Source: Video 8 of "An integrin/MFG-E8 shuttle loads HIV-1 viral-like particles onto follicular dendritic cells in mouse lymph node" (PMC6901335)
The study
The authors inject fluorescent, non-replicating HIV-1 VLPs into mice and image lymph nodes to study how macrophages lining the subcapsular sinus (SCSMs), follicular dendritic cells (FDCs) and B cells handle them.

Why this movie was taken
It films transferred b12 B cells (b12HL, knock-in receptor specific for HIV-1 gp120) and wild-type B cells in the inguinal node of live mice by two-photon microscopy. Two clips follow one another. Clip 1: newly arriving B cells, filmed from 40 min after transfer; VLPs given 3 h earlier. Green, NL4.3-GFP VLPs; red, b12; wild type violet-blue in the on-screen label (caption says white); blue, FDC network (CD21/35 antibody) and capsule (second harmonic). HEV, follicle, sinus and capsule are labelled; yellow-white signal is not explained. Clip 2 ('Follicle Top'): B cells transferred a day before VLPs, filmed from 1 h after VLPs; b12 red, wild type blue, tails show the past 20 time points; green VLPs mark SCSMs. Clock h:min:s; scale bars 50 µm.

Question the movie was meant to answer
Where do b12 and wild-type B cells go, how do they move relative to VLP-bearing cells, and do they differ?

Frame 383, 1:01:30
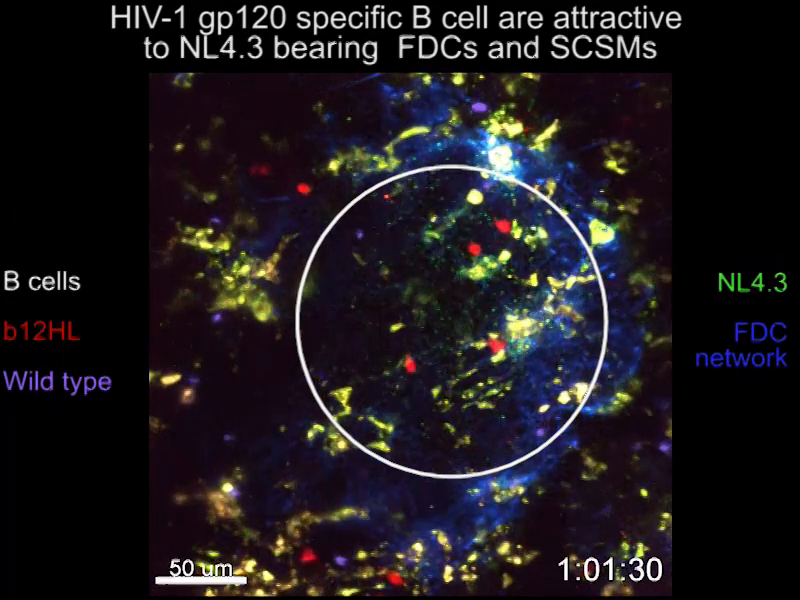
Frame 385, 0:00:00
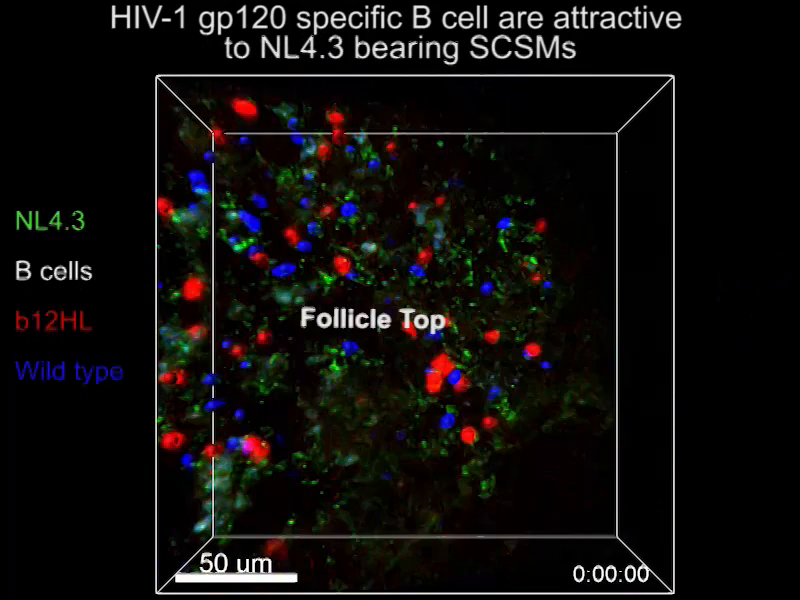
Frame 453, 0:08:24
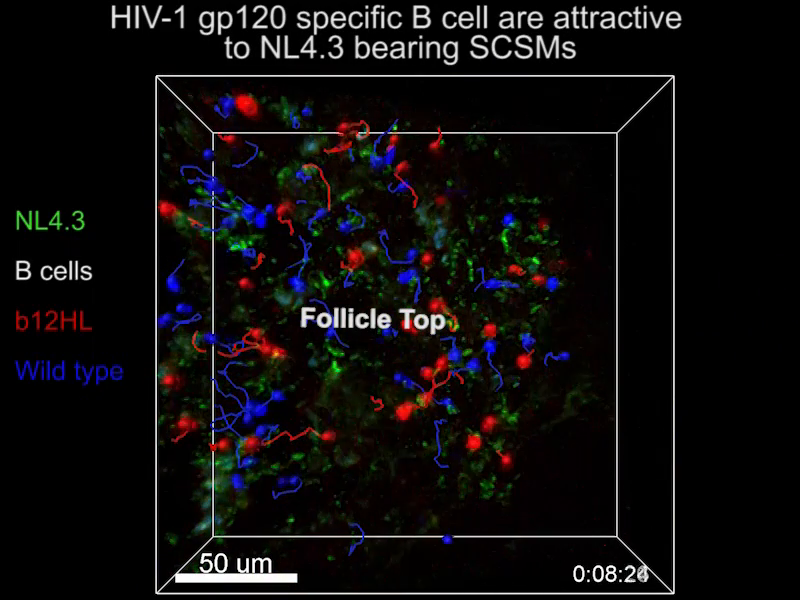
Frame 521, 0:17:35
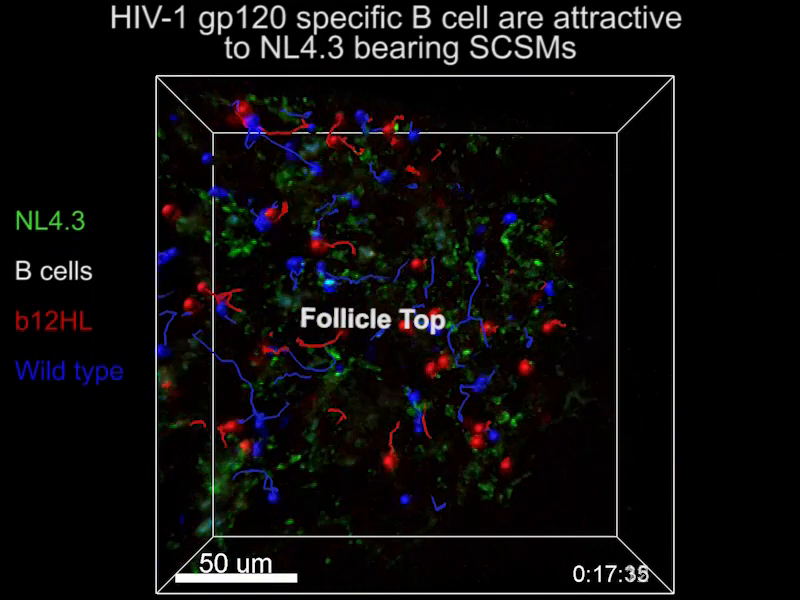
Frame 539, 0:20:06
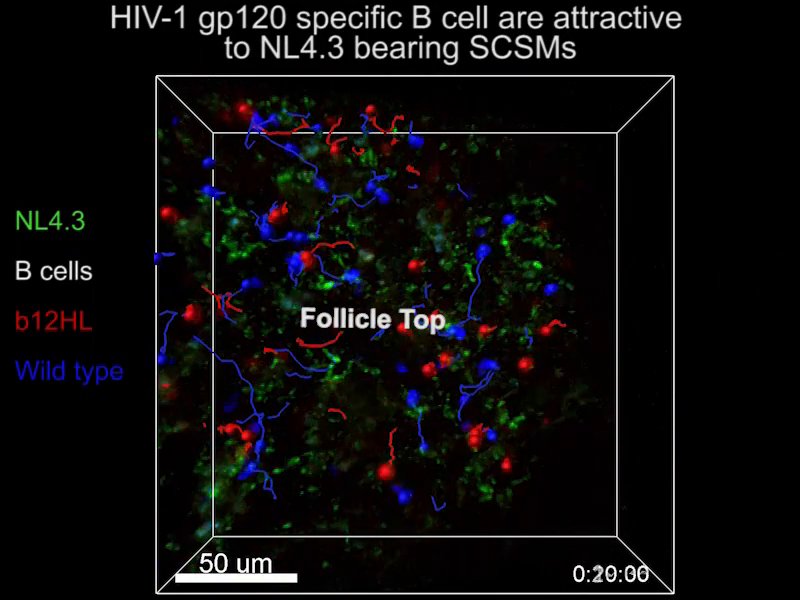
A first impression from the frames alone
A wild-type B-cell signal stays parked at a VLP-rich arc for the whole 20-minute clip. In every sampled frame a compact wild-type signal sits at the same end of a persistent VLP arc roughly 15 µm long, with almost no displacement, while other wild-type cells leave 20-40 µm paths. This stay is far longer than the three-minute wild-type pause already noted and matches the most stationary b12 cells. gp120 recognition should not be needed, so possible explanations include complement-receptor binding, integrin adhesion to an SCSM, or confinement in a macrophage fold. It may also be a dead or engulfed labelled cell. Same identity throughout is inferred from constant position.

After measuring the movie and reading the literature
One wild-type B cell stays put 20 minutes
One wild-type B cell sits still beside a structure rich in virus-like particles for a whole 20-minute clip, but at least half of random spots there are just as close to particles, so the movie does not show that the particles hold it, nor whether the cell is alive.

The first reader saw correctly. One wild-type B-cell signal sits at the end of a curved VLP-rich structure in 78 of 78 time points, linked without a gap for 20.4 min and ending 2.7 µm from its start. The field drifts by at most 0.3 pixel and neighbouring cells move.

Why it stays was not tested. The movie has no viability signal, no depth and no macrophage label, and no receptor was blocked. The one test available for a special link to VLPs was negative: the cell is within 1 µm of VLP signal in 88% of time points, but 55% of random cell-sized sites meet that in every sampled frame. One of the three full-clip wild-type cells is a median 6.7 µm from VLP. Some B cells in Video 7, which has no HIV VLPs but does have immune complexes, also occupy one spot for much of 20 min, though at lower occupancy (0.74-0.87).

The cell deforms little: area varies by 12%, less than in at least 90% of 33 moving wild-type fragments. That fits a dying or engulfed cell, which I put first at about 45%, but a live arrested cell also rounds up, and no known dead cell was measured for comparison. Its label stays bright, and early frames show a less regular outline. A second round, parked wild-type cell gave inconsistent shape values between two methods (area CV 0.32 and 0.10), so I lean on it little.

A live cell held at the macrophage remains possible (about 25%). For it: cell and arc share some motion in x (0.74), and in Video 9 a shape-changing wild-type cell stays on a VLP cluster until the cut. Against it: y motion barely agrees (0.27), the cell wanders more than the arc, and Video 9 clip 1 has no such wild-type stay.

The paper says wild-type cells failed to develop sustained interactions. Fig 7E shows this cell untailed; Fig 7F plots about twelve wild-type contacts, none beyond about 8 min, and no wild-type track slower than about 2 µm/min. The cell may have been left out of tracking or not judged a contact; which is unknown. The paper's contrast is not overturned: sites held at least 95% of the time number 8 for b12 and 3 for wild type.

This is one real exception, of unknown cause, not evidence for a new way of holding B cells.

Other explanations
1. Live WT cell held by the VLP-bearing SCSM without gp120 recognition: about 25%. For: 88% proximity, partial x co-movement, green-blue overlap at the edge in several frames, and 1 shape-changing WT cell on a VLP cluster in Video 9. Against: proximity at chance level, y correlation 0.27, low deformation, one cell only. Complement receptors, integrins and MFG-E8 were not tested.
2. Live resting or confined cell, VLPs irrelevant: about 22%. For: 1 parked but shape-changing WT cell (550,285) away from VLP. Against: the target deforms less than that cell.
3. Autofluorescent body or dye-laden phagocyte: about 5%. Against: as blue as migrating WT cells and unlike the cyan background patches.
4. Several cells in turn, drift or repeated frames: about 3%. Against: unbroken track, drift at most 0.3 px, moving neighbours.
Different depths of cell and arc are not excluded; this would remove the contact, not the parking.

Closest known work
Nearest: PMC6901335 (source, opened): same recording; reports WT contacts up to about 8 min and b12 contacts of about 15-21 min. Left as new: 1 WT cell parked 20 min near VLPs, with contact and cause unproven.
PMC4574315 (passages opened): same group, b12 and WT B cells with gp120-bearing interfollicular macrophages; abstract says 'persistent, but transient interactions'. The passages read report no 20 min WT stay.
PMC7614509 (passages opened): non-migratory follicular macrophages capture dying B cells, with occasional phagocytic vacuoles in resting follicles, so an engulfed cell is plausible; but dead fragments there can migrate, so immobility does not equal death.
PMC6413714 (only a reference-list passage read): cites Phan 2009 on relay by SCSMs and noncognate B cells; that paper (PMC2776777) is not in the collection, so not read.
Searches 18, 19, 25, 26, 27, 35 and 38: nothing closer in titles and abstracts; not an exhaustive search.

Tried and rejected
VLP adjacency as evidence of holding: rejected by the random-site null. Several cells passing: rejected by the unbroken track. Video 9 clip 1 as the same field: layouts do not match by eye. Errors met: first track seed was wrong and returned nothing; wrong scale bar in a check, corrected; memory failure in a check, repeated in a check. Not run: shape of parked b12 cells and of toxin-stopped B cells with the call-39 method, which would say whether low deformation separates dead from live arrested cells. Parked b12 cells had area CV 0.15-0.22 in a check, against 0.11 for the target there.

